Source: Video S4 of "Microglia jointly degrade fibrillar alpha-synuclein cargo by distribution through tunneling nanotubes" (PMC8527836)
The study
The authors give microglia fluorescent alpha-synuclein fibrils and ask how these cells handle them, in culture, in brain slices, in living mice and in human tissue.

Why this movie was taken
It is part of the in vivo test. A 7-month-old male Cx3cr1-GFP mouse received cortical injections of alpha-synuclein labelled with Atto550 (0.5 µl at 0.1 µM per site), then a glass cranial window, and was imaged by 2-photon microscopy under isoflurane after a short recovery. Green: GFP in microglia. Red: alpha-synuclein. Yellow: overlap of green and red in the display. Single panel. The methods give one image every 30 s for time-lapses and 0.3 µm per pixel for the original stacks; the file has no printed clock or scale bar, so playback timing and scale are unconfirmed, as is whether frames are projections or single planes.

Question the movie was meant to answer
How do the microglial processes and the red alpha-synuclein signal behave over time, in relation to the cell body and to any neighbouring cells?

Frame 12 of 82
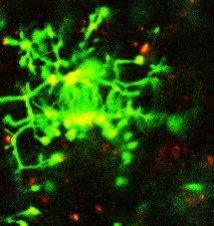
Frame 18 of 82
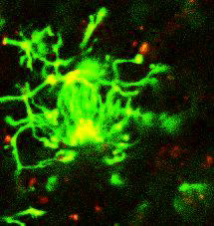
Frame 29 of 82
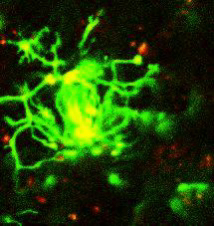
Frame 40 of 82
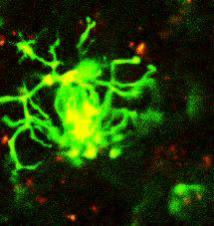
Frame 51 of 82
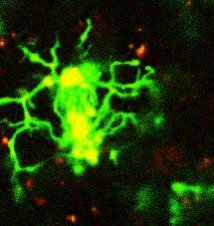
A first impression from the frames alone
Rival processes withdraw together once one cell occupies the target. Frames: two GFP bulbs facing the front from the far side appear or sharpen around frames 7-17, persist to about frame 31, and fade together by about frame 38. The thin neighbour fragment at the lower margin disappears over a similar interval, and the main cell's lower branch tip pulls back at frames 31-40. Alpha-synuclein deposits nearby stay visible, so general defocus is unlikely. The notes treat these losses one by one; their shared timing is not explained. Established: microglia keep territories and share damage responses. Inference: the packed wedge may seal the source and end the cue for all responders at once, or may signal 'occupied' by contact or by degrading ATP. That would be a winner-takes-all division of labour. Selective axial movement of thin tips is the main alternative.

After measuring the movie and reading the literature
Two microglial tips vanish together, others do not
In a living mouse brain, two of four microglial tips named as retreating together do fade in step, but the others leave at different times, and a 3D picture in the paper suggests the pair may belong to one hidden cell, so the movie does not show rivals giving up a target.

The test this claim needs, tracing each tip to its parent cell in z over time, cannot be run from the movie. What can be counted is against the wide claim: 2 of the 4 named losses share an onset, in one event from one mouse.

The cell throws a dense cone of processes downward, mostly formed by frame 20. Two GFP bulbs about 22 µm apart appear beyond its end at frames 7-14, wait, and fade in step: 90% at frame 32, half at frame 35 in both. Red deposits stay equally bright. Video S4 proves to be another crop of the same recording (shifts match, r = 0.91 in x), and its sharpness is steady, so a general loss of focus is unlikely.

The other losses do not fit. The lower-left fragment is half gone by frame 24. The main cell's branch shortens gradually, by eye. The one neighbour process that can be followed in plane stays. A blob elsewhere fades with the bulbs and partly returns. Against my view, the lower field does have a peak of loss at frames 33-36, though mostly from the bulbs, and close pairs of losses are slightly commoner here than in S4 (10.5% against 7.4%, untested).

The source paper supplies a simpler account. This is the Fig 6F cell, Video S3. Fig S7D, a stack of the same cells, shows a second microglia-like body beneath the cone with arms to both sides, mostly missing from the movie. Matching five landmarks by hand (agreement about 4 px) puts 2 of 2 bulbs on or beside that cell. Since much of that area is green, this could be chance, and the time of the stack is unstated. I put one hidden parent cell at about 50%. Its retraction, or its arms leaving the slice, would make matched timing ordinary. A fading local cue (20%) and a small local shift (12%) remain open.

The authors report retraction of the main cell's left branches and read it as disconnection after alpha-synuclein transfer; they do not discuss the bulbs. The Fig 6F panel marked 20:30 looks like frames 79-82, nearer 40 minutes.

The nearest papers I opened describe directed movement to injury and branch use within single cells, not rivals withdrawing. Seen: two bulbs fading in step. Untested: parent cell, cue, contact, repeat. A rule of 'winner takes all' is not supported.

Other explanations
1) Shared focal cue ending, one cell or several relaxing (about 20%). For: both bulbs drew toward the gap in frames 7-16 and fell in step. Against: the main cell's cone persists to frame 82 and its tip still creeps; no cue was measured.
2) Small local tissue or axial shift (about 12%). For: several px of x-y drift; a distant blob fades in the same frames and later partly returns. Against: flat red deposits, stable sister-crop sharpness, and jumps at 41, 49, 64 miss the fall.
3) Coordinated withdrawal of several rival cells after one takes the target (about 8%). For: the step of the two bulbs. Against: 2 of 4 losses only, 1 of 1 in-plane neighbour process stays, about 6 min lag, one candidate parent in S7D.
4) Independent retractions that coincide by chance (about 8%). For: a large number of losses throughout the movie. Against: matching 90, 75 and 50% times.
5) Disconnection after alpha-synuclein transfer, the paper's reading (about 2% for the bulbs): the asterisks mark the main cell's left branches, not the bulbs.

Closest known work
Nearest opened: PMC8527836 (source): the same cells; retraction of the main cell's branches after contact, read as post-transfer; nothing on several tips in step. PMC6513965 (opened, passages): two-photon tracking of microglial processes moving toward photodamage in mouse cortex, with isoflurane tested; same kind of directed response, no coordinated withdrawal in the passages read. PMC9674339 (opened, passages): zebrafish microglia engulf one neuron at a time, with branch extension and retraction speeds; allocation within one cell, not between neighbours. PMC4424843 (opened, passages around retract, converg, neighbor): retraction after LPS only; nothing on neighbours withdrawing. PMC12157663 (abstract only, not opened): CD72 in microglial tiling in vitro; spacing, not release of a target. What is left as new: only the in-step fade of 2 bulbs, n = 1, cause untested. No withdrawal among rival microglia was found in a limited search of open papers.

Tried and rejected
Drift: several px, corrected on deposits. Global defocus or bleaching: deposits flat, sister-crop sharpness stable; a local axial shift is not excluded. Repeated frames: none; jumps at 41, 49 and 64 miss the bulb fall. Field-wide clustering: small excess of close pairs over S4, not tested for significance; by distance 13.8, 8.9, 10.7% here (near, mid, far) and 8.6, 6.5, 7.7% in S4. S4 as an independent control: dropped, same recording. Overlap of the two crops by template matching: no coherent offset. Not possible: per-frame z tracing, an ATP or other cue readout, a second independent event.

